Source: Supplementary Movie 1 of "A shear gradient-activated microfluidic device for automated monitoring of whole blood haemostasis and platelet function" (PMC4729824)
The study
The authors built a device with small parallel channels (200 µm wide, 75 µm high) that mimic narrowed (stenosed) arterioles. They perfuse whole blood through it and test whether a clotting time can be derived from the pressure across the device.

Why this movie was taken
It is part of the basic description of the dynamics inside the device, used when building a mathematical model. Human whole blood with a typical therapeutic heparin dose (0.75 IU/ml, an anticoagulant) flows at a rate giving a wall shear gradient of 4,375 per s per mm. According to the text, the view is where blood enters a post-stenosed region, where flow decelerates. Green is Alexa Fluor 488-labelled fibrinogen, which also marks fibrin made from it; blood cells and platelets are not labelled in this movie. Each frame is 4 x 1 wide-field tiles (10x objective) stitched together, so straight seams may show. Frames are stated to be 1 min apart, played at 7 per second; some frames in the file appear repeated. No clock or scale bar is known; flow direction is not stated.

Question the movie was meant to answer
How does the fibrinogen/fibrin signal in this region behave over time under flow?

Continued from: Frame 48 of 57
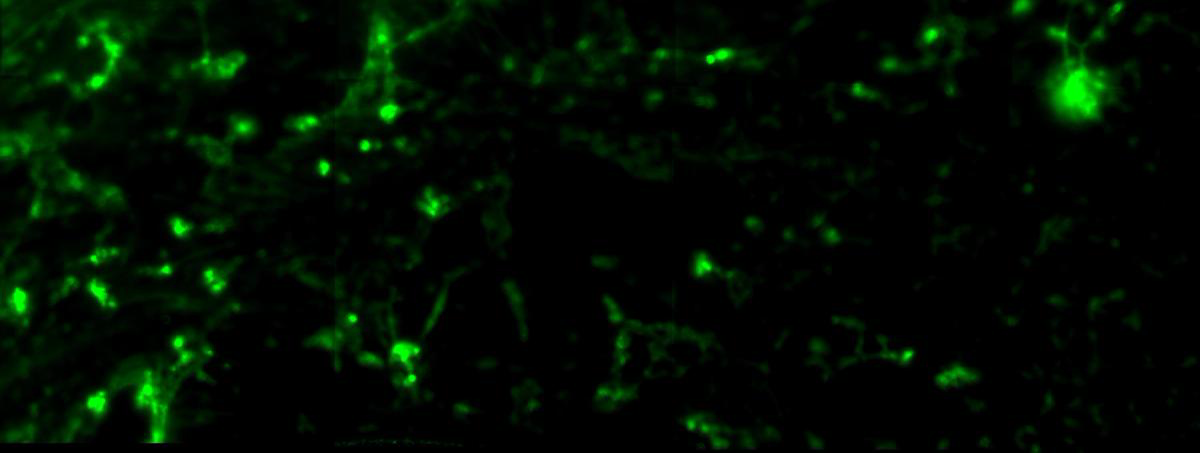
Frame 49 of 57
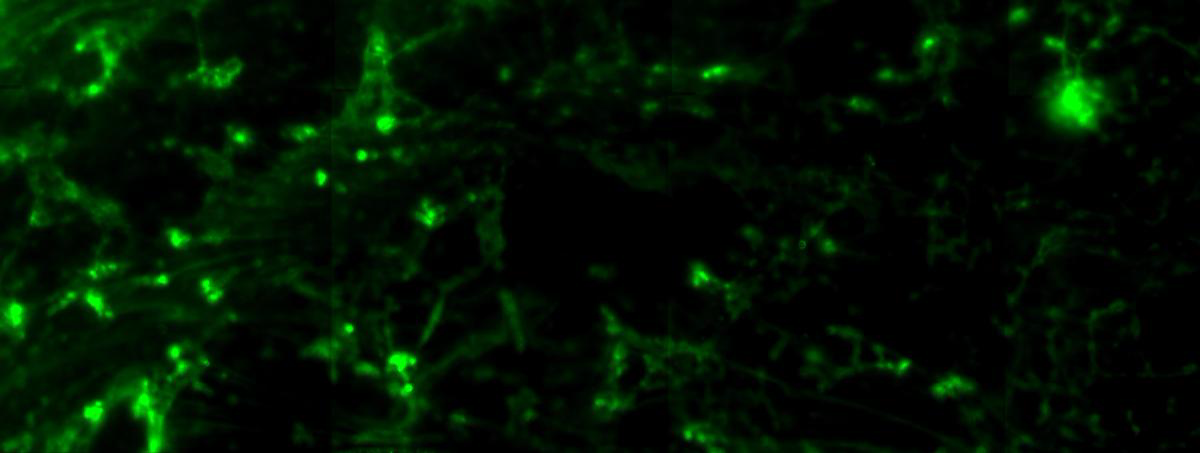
Fibrin is probably now polymerising across most of the field, and the long fibres inferred at frame 48 are confirmed by their persistence. In the crowded region the same curved bands strengthen and gain neighbours, sweeping obliquely past the clusters toward mid-channel. Some lead away from bright aggregates on the side facing the sparse end, as if anchored there and drawn out by flow; this fits the tentative direction, though fibres could also simply have caught on those deposits.

Beyond mid-channel, fine branching strands now link many of the faint patches seen a minute ago, reaching well into the sparse end. They are less aligned than the bands, and slightly sharper focus may reveal some of them. The bright aggregates, including the largest, barely change, so platelet deposits seem to act mainly as anchors while fibrin fills the spaces. Thrombin activity therefore probably extends beyond the densest deposits despite heparin, but one large mid-channel gap stays empty, so coverage is incomplete.

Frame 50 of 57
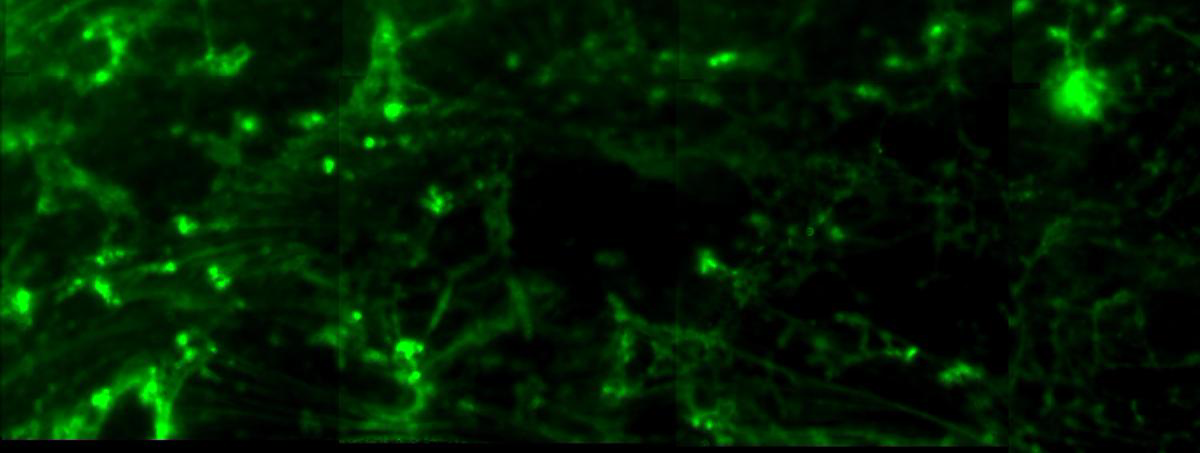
Fibrin is probably now forming across the whole field at once: fibrinogen/fibrin signal rises by about half in this single minute, the largest one-minute gain so far, and the visibly labelled share of the field grows from about 28% to nearly half. Dim spaces gain far more in proportion than the bright aggregates, so this is not simply a brighter display. In the crowded region the curved bands keep their paths and become more continuous, the arch between two wall-side aggregates fills into a stronger link, and a soft haze fills the spaces around them. The haze probably contains fibrin above the focal plane, although labelled fibrinogen held in slowed plasma would look the same.

The sparse end takes part: its labelled area roughly doubles, long straight fibres near the side wall become clearer, and the branching mesh persists and strengthens. That persistence makes a momentary focus change a weaker explanation for the mesh reported at frame 49.

Such a burst fits thrombin amplification on platelets outrunning heparin and washout; in unheparinised blood on tissue factor and collagen at low shear, fibrin likewise starts around aggregates and then spreads with a secondary burst (PMC3827262). The bright aggregates hold their relative positions. The mid-channel gap keeps an unlabelled core but shrinks at its edges.

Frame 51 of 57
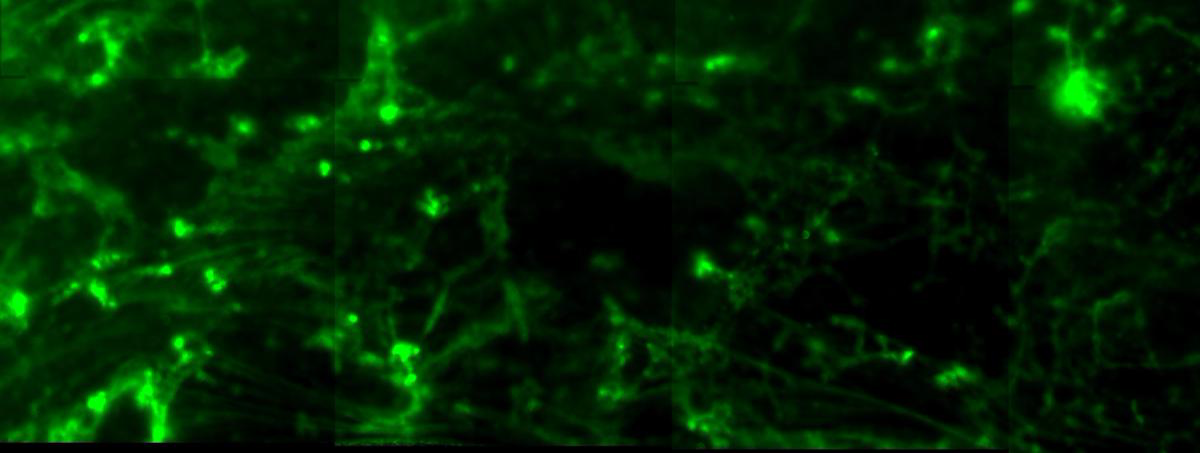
The fibrin-rich network is still accumulating over most of the field, though more slowly than in the previous minute: total signal rises by about a fifth, and the labelled share of the field goes from nearly half to about 60%. The gain is mostly diffuse, filling the spaces between strands, and is greatest among the aggregates at the crowded end. Thrombin is probably still making fibrin in the spaces the network encloses, including above the focal plane, where strands should slow the flow and hinder washout; retained labelled fibrinogen could add to the haze.

The framework itself is stable. The curved bands keep their paths past the aggregates, the strand drawn out from one small aggregate toward the sparse end stays attached, and the filled arch, the long straight fibres and the branching mesh all persist. No tearing is visible, so the fibres carry the load that flow places on them. The largest deposit and other aggregates remain anchored, with only a shared imaging offset. The mid-channel gap narrows further as signal creeps in from its edges, but its core is still unlabelled. Growth has slowed rather than stopped, so inhibition and washout do not yet balance fibrin formation.

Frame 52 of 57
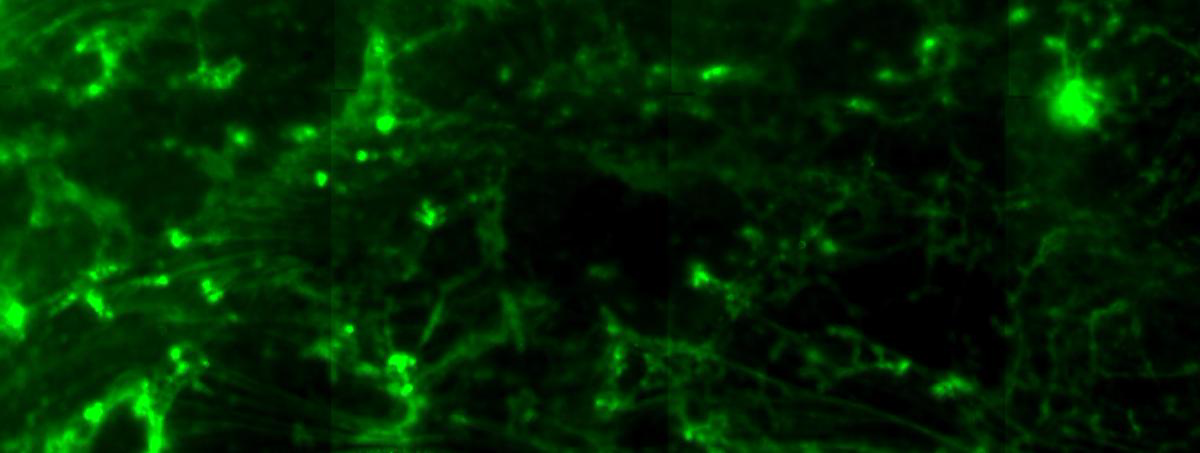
The fibrin-rich network continues to gain material, again more slowly: total signal rises by about a tenth, following gains of about half and a fifth in the two preceding minutes. Growth is now uneven. It is strongest at the crowded end, where the large aggregate at the edge of the field brightens with the haze around it and the strand to its nearest neighbours becomes more continuous; parts of the sparse end also gain, while the middle of the channel changes least. Thrombin is probably still adding fibrin where activated platelets are densest, including above the focal plane, although fibrinogen binding to trapped platelets could look similar.

The curved bands, the strand drawn from the small aggregate, the long fibres near the side wall and the sparse-end mesh keep their shapes under flow. The bright aggregates, including the largest, stay anchored, since the displacement they share is an imaging offset. The mid-channel gap shrinks a little more at its margins, leaving a smaller unlabelled core. Deposition is thus decelerating, perhaps because fewer spaces remain, fibrinogen delivery falls as the network fills the channel, or heparin and washout regain ground; none of these is measured, and no plateau has been reached.

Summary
Flowing blood supplies platelets, fibrinogen and clotting factors while washing thrombin away and pulling on deposits. Heparin strengthens antithrombin's inhibition of thrombin and factor Xa. Times below take one frame as one minute. The last five frames repeat frame 52, so observation ends there.

The field is almost unlabelled at first; anchored foci appear within the first ten frames, and most then grow by about a fifth per minute. By frame 18 many more had been recruited, mostly at one end. From frames 18 to 24 recruitment peaked and weak deposits were lost, returning the signal almost to its starting level. A second wave of larger aggregates then roughly doubled it by frame 36, as deposits turned over and compacted without lasting bridges. Persistent branching strands, probably fibrin, joined clusters from frames 37–38. Spread slowed around frames 42–45, then long curved bands and haze appeared by frame 48. Between frames 48 and 52 total signal tripled, fastest at frame 50, as a mesh and diffuse material covered most of the field around early aggregates that still served as anchors.

Thrombin probably came to exceed local inhibition and washout, but neither thrombin nor platelets were labelled.

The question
The fibrinogen/fibrin signal accumulates under flow in stages and accelerates strongly near the end. Isolated foci increase and turn over (frames 10–36), strands bridge them (37–45), and a network with haze extends across most of the field (46–52). Mean signal is about 4 display units at frame 36, 13 at frame 48 and 38 at frame 52. The last one-minute gains fall from about half to a fifth to a tenth, so growth is slowing but no plateau is reached. The rise is neither smooth nor uniform: it dips after frame 20, starts mainly at the crowded end and fills the mid-channel last.

The movie answers this clearly in qualitative terms and gives relative rates, but only partly the mechanism. Faint signal is clipped to black, bright aggregates saturate, and the label cannot separate fibrin from platelet-bound or retained fibrinogen. In a related stenosed, tortuous device, more heparin meant less fibrin coverage (PMC7113244), but with no unheparinised or thrombin-blocked control this movie cannot show how much heparin delayed growth.

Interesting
1. Aggregates are widespread roughly 20 minutes before lasting bridges appear, and the field-wide burst comes about 10 minutes later still. This could mean that fibrin spread needs a local thrombin threshold, with platelet deposits preparing the sites. At low shear on tissue factor and collagen, fibrin also began around aggregates, spread with a secondary burst, and lost that burst in mild factor VIII deficiency (PMC3827262). The delay is clear; the cause here is uncertain. Label platelets, add a thrombin-activity reporter, and compare heparin doses, a direct thrombin inhibitor and αIIbβ3 blockade.

2. Strands near the crowded end form long bands mostly along the channel, whereas the sparse end develops a branching, less aligned mesh. Local shear may set fibrin architecture, although distance from the surface or focus could contribute. I am fairly confident of the contrast, less of its cause. Confocal stacks with flow mapping and varied flow rates would test it.

3. A mid-channel gap resists filling: fibrin grows around it and the dark area in and around it shrinks by more than half between frames 48 and 52, yet its core stays at display black. It may lack attached platelets, be washed more strongly, or contain fibrin outside the focal plane. The lag is clear; its cause is a guess. Repeat runs, surface-adhesion mapping, depth imaging and tracer particles could separate these possibilities.

